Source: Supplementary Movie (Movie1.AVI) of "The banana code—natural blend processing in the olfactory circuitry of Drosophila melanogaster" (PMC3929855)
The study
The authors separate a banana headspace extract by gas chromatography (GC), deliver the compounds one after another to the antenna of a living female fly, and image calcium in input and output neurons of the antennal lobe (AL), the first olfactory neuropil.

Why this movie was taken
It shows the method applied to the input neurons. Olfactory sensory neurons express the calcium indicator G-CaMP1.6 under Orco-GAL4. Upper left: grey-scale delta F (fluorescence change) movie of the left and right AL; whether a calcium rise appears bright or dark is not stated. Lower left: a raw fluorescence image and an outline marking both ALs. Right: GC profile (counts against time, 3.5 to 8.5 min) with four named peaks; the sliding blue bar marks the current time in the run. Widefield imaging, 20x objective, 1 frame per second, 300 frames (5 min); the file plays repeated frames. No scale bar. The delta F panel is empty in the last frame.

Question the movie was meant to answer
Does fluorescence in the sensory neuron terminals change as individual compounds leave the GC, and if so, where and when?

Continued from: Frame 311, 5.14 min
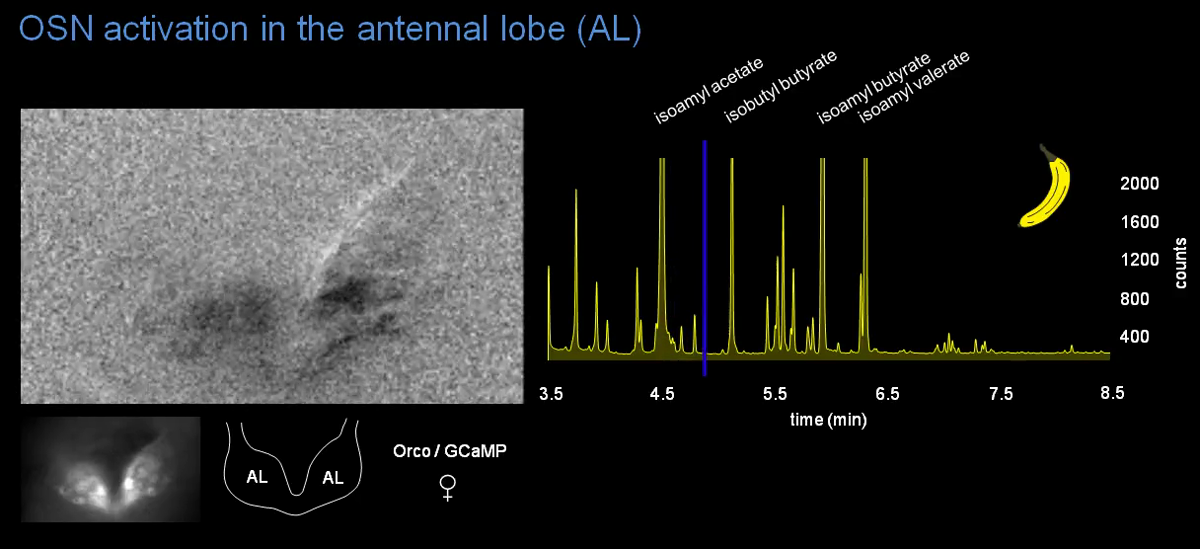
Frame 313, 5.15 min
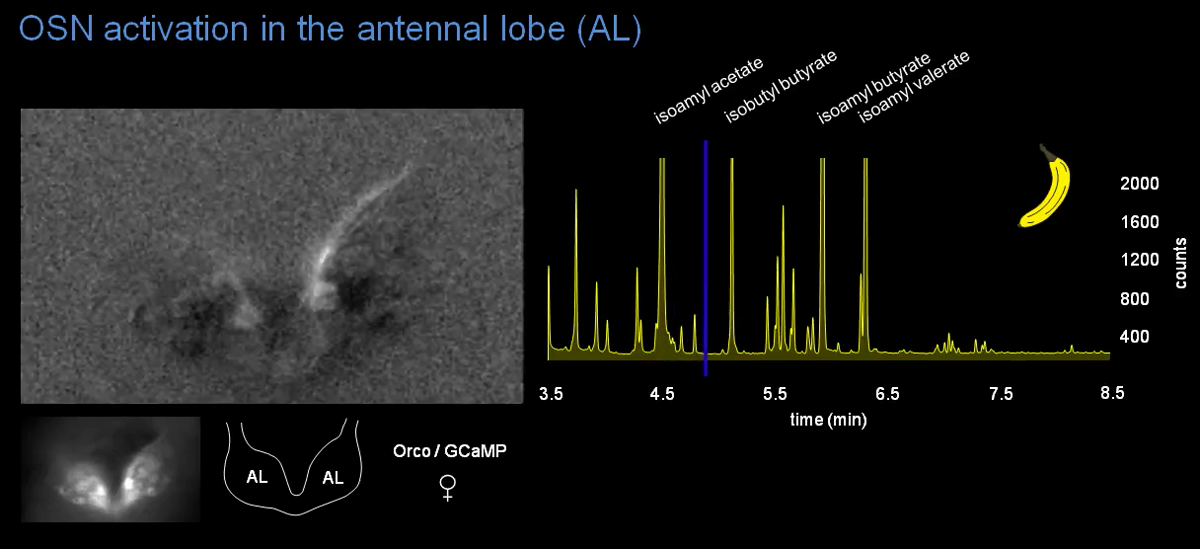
The sensory neurons of the medial glomerulus have fired again, although almost nothing is leaving the GC. Within about one imaging step, compact bright spots returned at the mirrored near-medial sites, where both lobes had been dark. Isobutyl butyrate is still roughly 14 seconds away, far more than the one- or two-second lead seen before other peaks, and the 4.79 min compound passed six or seven seconds ago. A spontaneous burst shared by sister neurons is therefore a stronger explanation here, though a delayed response or a trace compound below the GC detector's sensitivity remains possible.

The terminals can still take up calcium from a darkened baseline, so that darkness does not mean the neurons or their G-CaMP have failed. Dark patches remain beside the spots.

The nerve strand sharpened at the same moment, and a pale arc leads into the opposite spot. Both could be incoming axons carrying the volley, but the strand has brightened without spots before, so displacement probably contributes.

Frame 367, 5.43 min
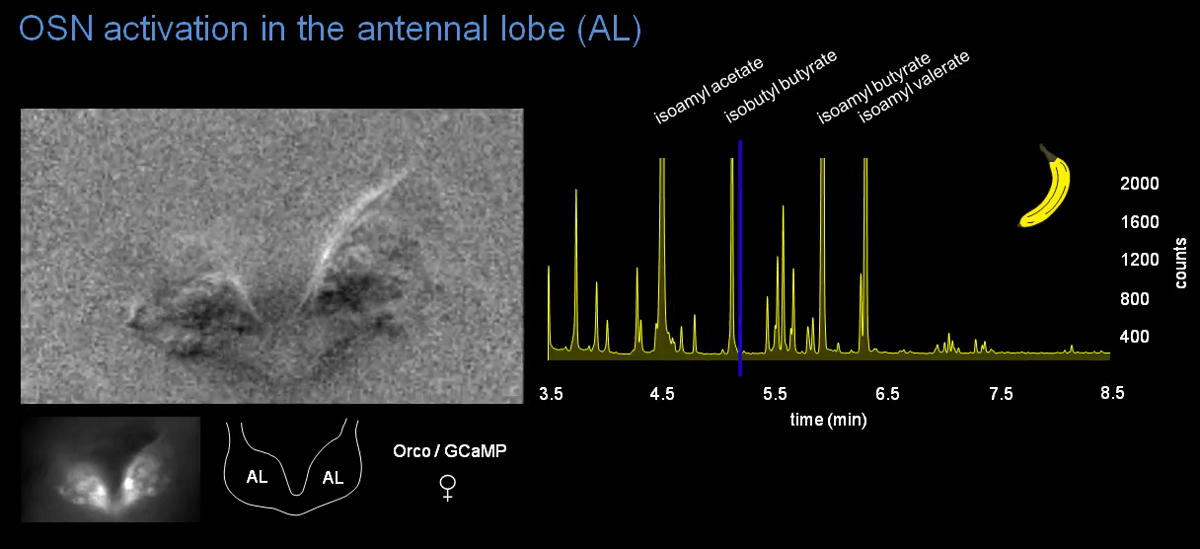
The sensory terminals pass through two new patterns, and the second is a broad answer to isobutyl butyrate. The medial pair fell silent within about two seconds. A different pair, directly above it in both lobes, then fired strongly from about 4.98 to 5.01 min by the bar and faded over the next few seconds. The dark patches kept their places, so a shifted brain would not explain the move well; another receptor class has probably been recruited. It peaked about three seconds ahead of the tiny bump near 5.05 min, so a trace compound or another burst shared by sister neurons is possible. Soft patches farther out brightened in both lobes as the bar crossed that bump.

As isobutyl butyrate left the GC, several glomeruli lit up together: the medial pair, the higher outer pair and patches above them, at matching places in both lobes. The response was strongest about one to two seconds after the peak and gone about a second later. An abundant ester binding several receptor types would do this. Fine ridges sharpened across the lobes at the same time, so movement adds to the pattern, but the medial spots rose and fell while the ridges remained.

The strand stays bright throughout, again unlinked to the spots.

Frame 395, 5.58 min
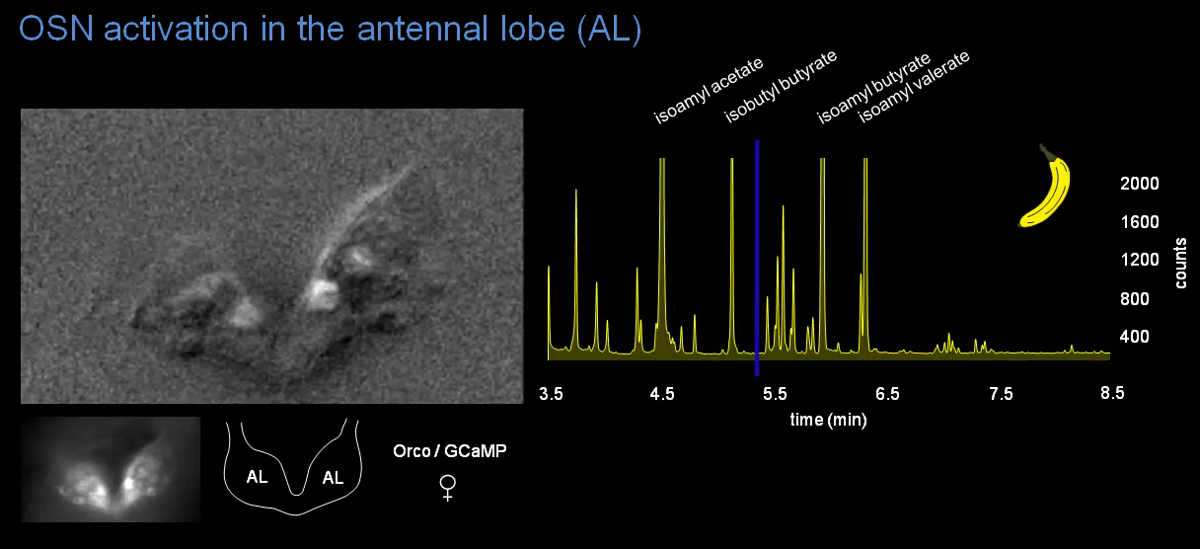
The medial glomerulus's sensory neurons fire two separate bursts, and the second recruits another receptor class. A weaker mirrored pair of spots appeared about six seconds after isobutyl butyrate passed, was gone within a second or two, and both lobes stayed dark there for several seconds. Now the pair is back abruptly and strongly. With it comes the pair that lies farther out and higher in each lobe, bright on the nerve-strand side and weaker opposite, at the same sites that answered near 4.68 min.

The first burst coincides with a barely visible ripple of the GC trace near 5.24 min, so a trace compound is possible, as is a delayed isobutyl butyrate response. The second comes about 14 seconds after that peak and five before the next, with no clear feature on the trace. Spontaneous bursting shared by sister neurons could explain it, but it would have to involve two receptor classes at once, for which an undetected compound binding both is at least as simple.

The nerve strand faded and then brightened during the silent gap, again tracking movement or focus rather than firing.

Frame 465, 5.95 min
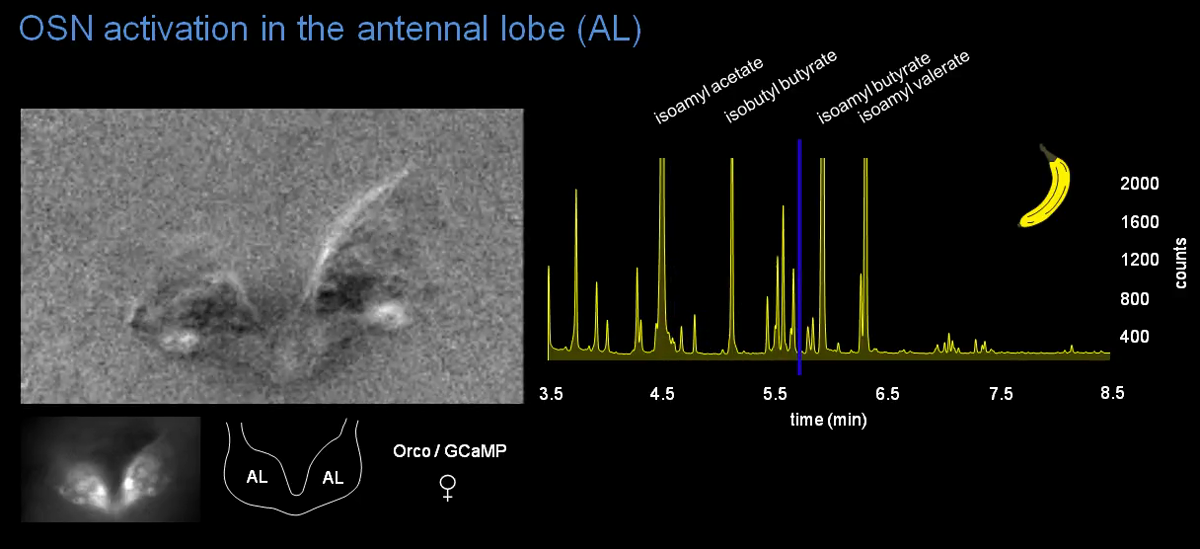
The sensory terminals now give a changing glomerular code as a dense cluster of compounds leaves the GC. The medial pair fell silent and the low, lateral pair fired strongly in both lobes about two seconds before the first peak of the cluster, near 5.46 min. As the bar passed that peak, an upper-medial pair joined it, and a second or so later the medial pair took over from the upper one; by the next peak the lateral pair was alone. The medial pair then fired hard on the tallest minor peak, near 5.60 min. Near 5.67 min it shrank to remnants for one imaging step while the intermediate pair flashed beside the lateral one, and it came back on the peak near 5.69 min before going silent. The lateral pair stayed on throughout, at roughly half its starting strength, and now remains alone.

Compounds activating different receptor sets would explain these mirrored switches, most of which fall within about two seconds of a peak, so odour responses look likelier here than shared spontaneous bursts. Exact assignments remain uncertain, since peaks nearly overlap.

The tissue beside the lateral spots darkens when they fire alone, which would fit GABA-mediated inhibition, but similar darkness between earlier peaks argues for caution.

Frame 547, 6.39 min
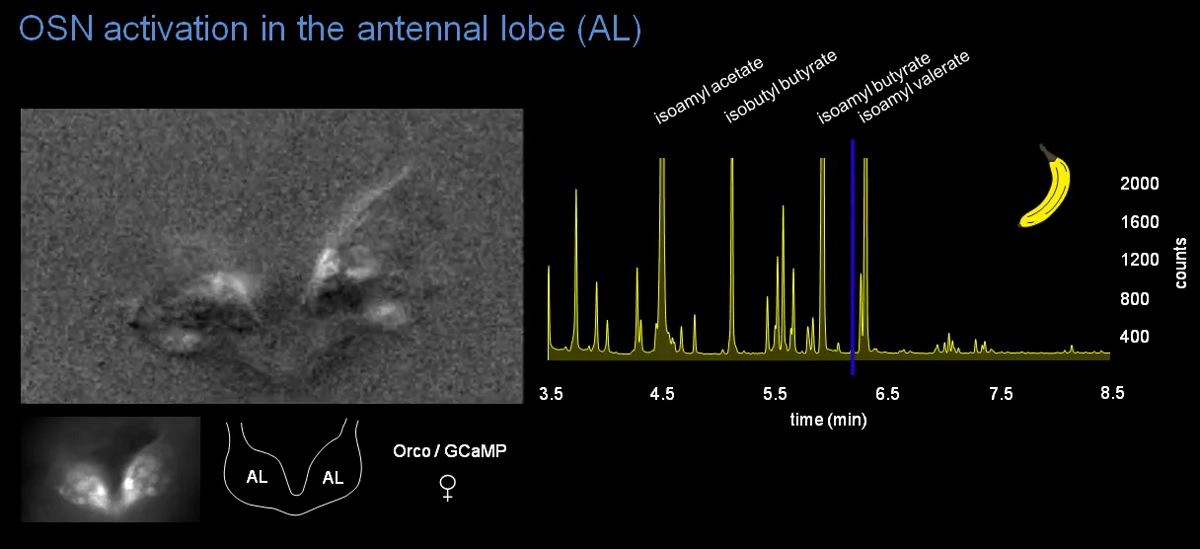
The sensory neurons give a broad response shortly after isoamyl butyrate leaves the GC. The medial pair had already fired briefly on the small peak near 5.86 min, with the upper-medial pair following for a moment, and then only the lateral pair was active until the ester came. About two to three seconds after the isoamyl butyrate peak, the medial terminals and several patches across the upper parts of both lobes lit up together; most were gone about two seconds later and the last upper-medial patches a few seconds after that. An abundant compound binding several receptor types, some only weakly, would recruit many glomeruli this way. The lateral spots held their places, so movement alone is unlikely.

The medial pair flashed once more on the very small peak near 6.09 min, so these neurons may report compounds that barely register on the detector. The lateral pair remained bright across peaks and gaps; slow odour clearance or sustained firing could hold its calcium up.

Dark areas beside it returned after the broad response, and one core stayed dark throughout. Presynaptic inhibition is possible, but unresponsive terminals would look similar.

Now an upper-medial pair has appeared, with a neighbouring spot on the nerve-strand side, as the bar crosses a tiny bump near 6.21 min. Isoamyl valerate is still about seven seconds away, so a trace compound, a delayed response or a spontaneous burst is likelier.

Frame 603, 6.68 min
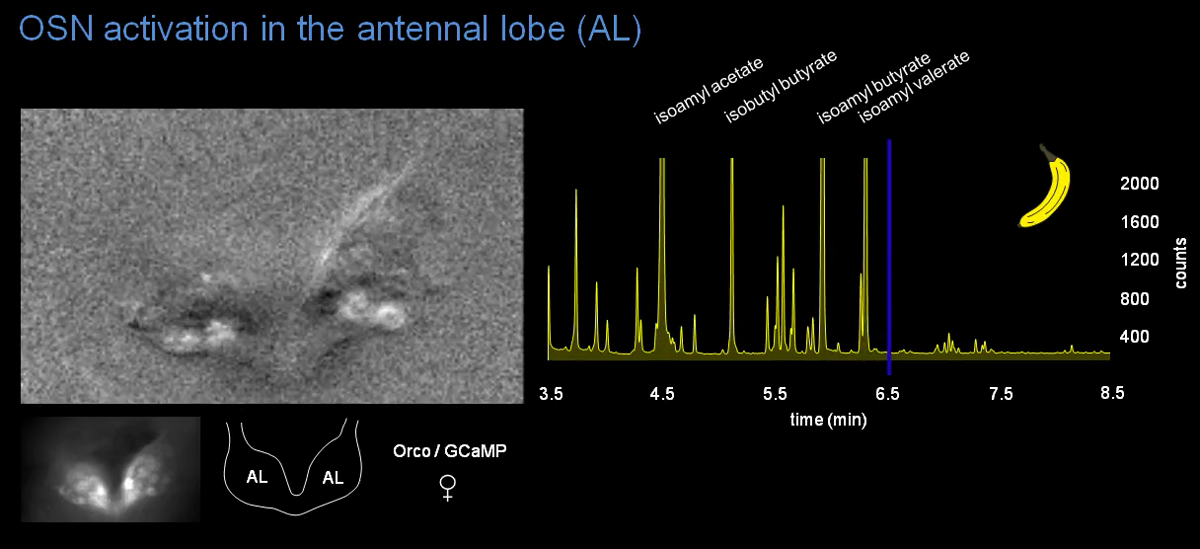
The sensory neurons answer isoamyl valerate in a sequence that looks much like the isoamyl butyrate response. The upper-medial pair was already fading before the peak, so valerate cannot have started it. Medial terminals then fired with the small companion peak, about a second before the valerate peak itself, strongly on the nerve-strand side and more weakly opposite, so the companion compound may be their trigger. About two seconds later, just after the valerate peak, patches above the lateral spots joined in both lobes, at the sites that answered isoamyl butyrate. Within another two or three seconds only the lateral pair was clearly left. Two similar esters probably engage overlapping receptor sets, although the blurred strand suggests that a focus shift added some glow.

The lateral pair has stayed bright for another 20 seconds, favouring sustained firing or slow odour clearance over separate responses to each peak. The intermediate pair then lit up beside it about nine seconds after valerate, stronger than before, and is already down to about a third of its height, with almost nothing eluting. A delayed response or a trace compound is possible. On the nerve-strand side it lies partly in tissue dark just before, so those terminals are not simply bleached.

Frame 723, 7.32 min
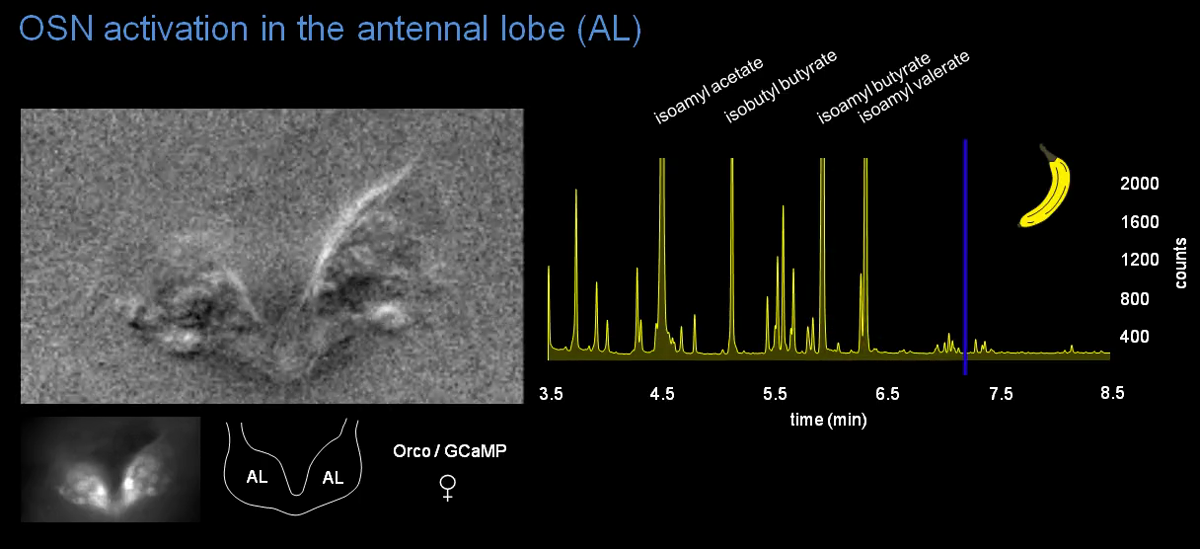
The sensory terminals settle back to one persistent pair of glomeruli, and then a further receptor class answers the small cluster of compounds near 7 min. The intermediate pair fell silent within about two seconds. As the bar crossed the tallest small peaks, near 7.07 and 7.11 min, a new pair appeared at the outer edge of both lobes, beyond the lateral glomerulus. It rose within about two seconds, at mirrored places, and faded over the next three or so. These neurons had been almost silent until now apart from a weak flash with isoamyl acetate, so a minor compound can drive a channel that the abundant esters barely use.

The lateral pair has stayed bright for another 40 seconds or so, through the peakless stretch, at a nearly constant level. Since compounds leave the GC in seconds, lingering odour or sustained firing after the receptors were strongly driven is likelier than fresh responses. Slow calcium clearance alone is a weaker explanation, because neighbouring terminals switch off quickly.

The strand, the arc in the opposite lobe and fine relief repeatedly sharpen and blur together while the lateral spots hold position, as expected from brain movement or focus shifts. The arc returns without medial spots, so it probably did not report incoming axonal firing at 5.15 min.

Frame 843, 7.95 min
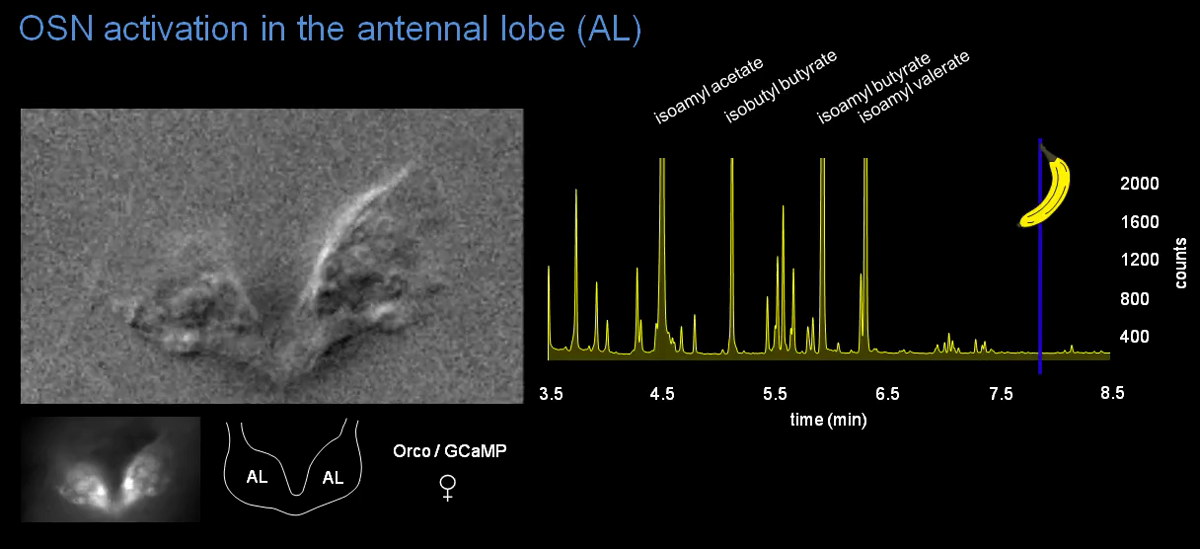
The sensory neurons of the intermediate glomerulus answer once more, and otherwise the lateral pair remains the only persistently active one. Just before the bar reached the small peak near 7.3 min, compact spots appeared between the medial and lateral sites in both lobes, and they were gone about three to four seconds later. The lead of one to two seconds matches that seen before larger peaks, so a minor compound is the likely cause. The neighbouring peak near 7.4 min recruited no clear pair, so that compound was probably too dilute, or a poor ligand for the receptors represented here. An upper-medial brightening followed near 7.64 min, with nothing on the trace; it came as the nerve strand and opposite arc sharpened, so movement may account for it.

The lateral signal declines slowly, more on the nerve-strand side, while the opposite spots keep a weak double shape. Both spots look weaker when the strand and the opposite arc sharpen, and recover when those blur, so movement accounts for the fluctuations. A slower decline beneath them fits odour gradually leaving the receptors or the antenna, and neurons returning towards resting firing.

With almost nothing eluting for almost 30 seconds, continued stimulation by fresh compounds is unlikely. Some of the remaining pale signal may instead be brain displacement, since dark and pale edges persist throughout both lobes.

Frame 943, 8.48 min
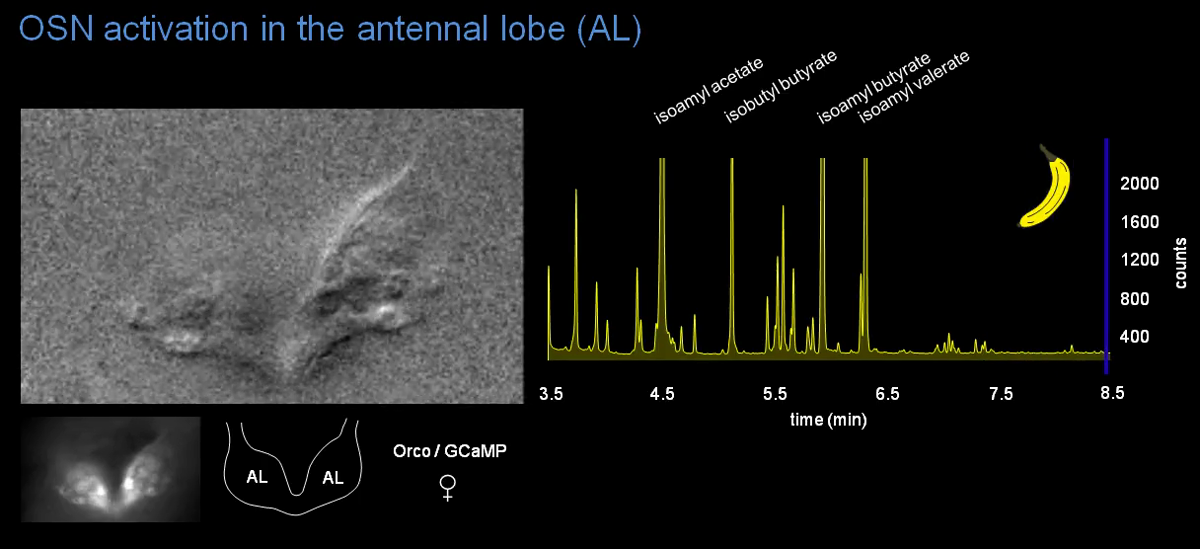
The lateral glomerulus's sensory terminals end the run still brighter than at the start, with no fresh compound to explain it. Both spots persist in place at nearly equal strength, the strand-side one about a quarter weaker than at 7 min and now almost steady. Since this signal began near 5.42 min it has lasted about three minutes, which suggests sustained firing or lingering odour after strong stimulation, although a lasting displacement of a bright glomerulus could add to it. In other recordings, one adult fly sensory neuron class kept firing for nearly 220 seconds after a brief pulse of particular odorants (PMC4735300).

Two weak responses interrupt the quiet. Near 8.0 min compact spots returned for about two seconds at the medial sites in both lobes; the nerve strand did not change as they appeared, so calcium is likelier than movement, yet nothing marks the GC trace there. A second pair, just above and slightly lateral to the medial sites, lit up for two or three seconds on the tiny peak near 8.17 min, which makes a trace compound the likely cause.

Across the run, the terminals change in restricted, mirrored glomeruli, around peak clusters, the esters and also very small peaks. Bursts without a visible peak and the persistent signal limit matching each response to one compound.

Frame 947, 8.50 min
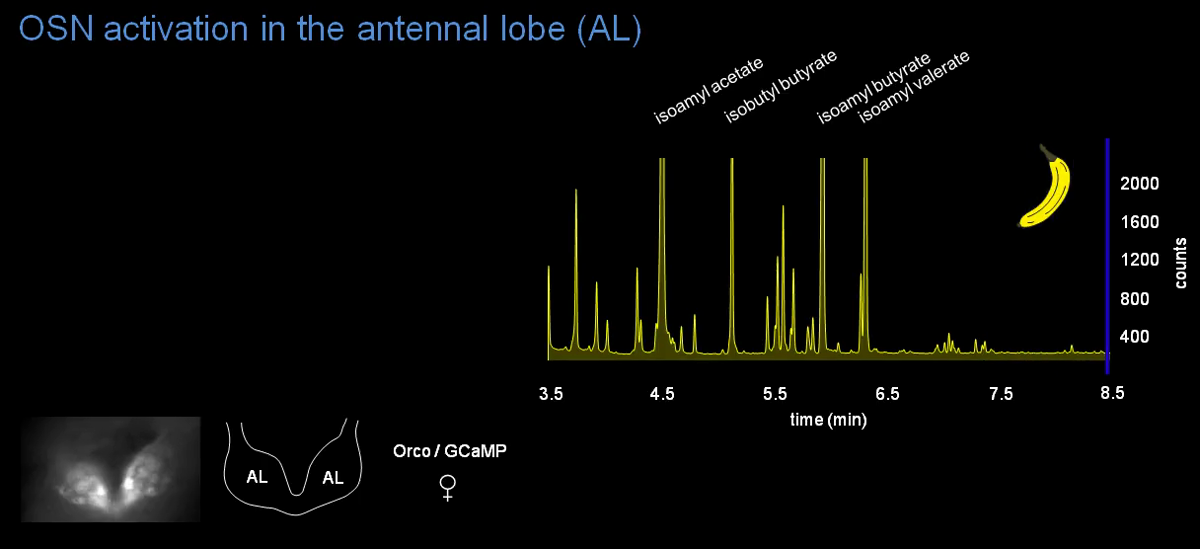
The sensory terminals show no change that can be read here, because the delta F recording has ended and its panel is empty; the loss of signal is not the neurons falling silent. In the last measured images, which are essentially identical, the lateral glomerulus was still bright in both lobes, with dark patches beside it and the nerve strand still pale. The movie therefore never shows these terminals returning to their starting level, and whether their calcium would have recovered once lingering odour cleared, or was held up by sustained firing, stays open. A lasting displacement of bright tissue cannot be ruled out either.

The raw image that remains is a reference picture of G-CaMP in the terminals, so it does not report their activity now. A longer odour-free recording, or a run with clean air, would separate persistent firing from drift.

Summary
Sensory neurons sharing a receptor project to matching glomeruli, mostly in both lobes. Odour drives spikes and terminal calcium, so G-CaMP shows which receptor channels are active. Bright was probably calcium entry. By the GC bar, a near-medial pair pulsed from about 3.6 min, on the peaks at 3.74 and 3.92 and near smaller bumps; an intermediate pair flashed at 4.03, and a lateral pair joined the medial one at the twin peaks near 4.3. Isoamyl acetate (4.5) evoked about three seconds of medial and intermediate activity, and small peaks at 4.69 and 4.80 recruited other pairs. The medial pair fired near 4.9 and an upper pair near 5.0 without a clear peak. Isobutyl butyrate (5.13) evoked a brief response in several pairs. From 5.4 to 5.7, dense peaks came with switching among medial, upper, lateral and intermediate pairs. Isoamyl butyrate (5.93) and isoamyl valerate (6.33) were followed by similar broad responses. Weak, mirrored flashes marked small late peaks near 7.1, 7.3 and 8.17. The lateral pair, on since 5.42, persisted until measurement ended near 8.5. Movement or focus shifts contributed throughout, especially to the antennal nerve strand.

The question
Largely yes. Terminal fluorescence changes in restricted, mirrored glomeruli, at the twin peaks (frames labelled 4.56–4.68), at all four named esters (in the intervals ending at 5.04, 5.43, 6.39 and 6.68), in the dense cluster (5.95) and at several minor peaks. Of about 36 bursts, 29 came within about two seconds of a peak or small bump on the trace; shifting the bursts in time leaves about half that close. Individual compounds still cannot be matched securely to glomeruli: peaks overlap, a few bursts have no visible peak, the lateral signal outlasts them, the esters recruit several pairs, and this is one run without a clean-air control. Exact delivery delay and glomerular identities are not given.

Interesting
First, very small GC peaks evoke clear bursts, so the antenna seems to resolve compounds that barely register on the detector. Yet bursts at bar times 4.9, 5.36 and 8.0 have no visible peak. These could be trace compounds or shared spontaneous volleys, copied to both lobes by bilateral axons. After 6.4 min, when little eluted, the medial pair almost stopped bursting, which favours odour. I am fairly sure of the bursts, less of the cause. Clean-air runs and sensillum recordings coupled to the same GC would test it.

Second, the lateral pair stays bright for about three minutes, falling slowly after 7 min, while other pairs switch off within seconds. Its neurons may keep firing, as one adult class did for nearly 220 seconds after a brief pulse of particular odorants (PMC4735300), or odour may linger; displacement could add. I am moderately sure it is neural. Single-ester pulses with a long odour-free period and a calcium-insensitive reference fluorophore would help.

Third, dark areas sit beside active glomeruli. They deepened within the first minute and then became shallower, so steady bleaching is unlikely. GABA-mediated presynaptic inhibition is known in these terminals (PMC4994068), but suppressed resting firing, focus drift or movement could also explain them, and I am unsure. Blocking GABA receptors with motion-corrected imaging would separate them.

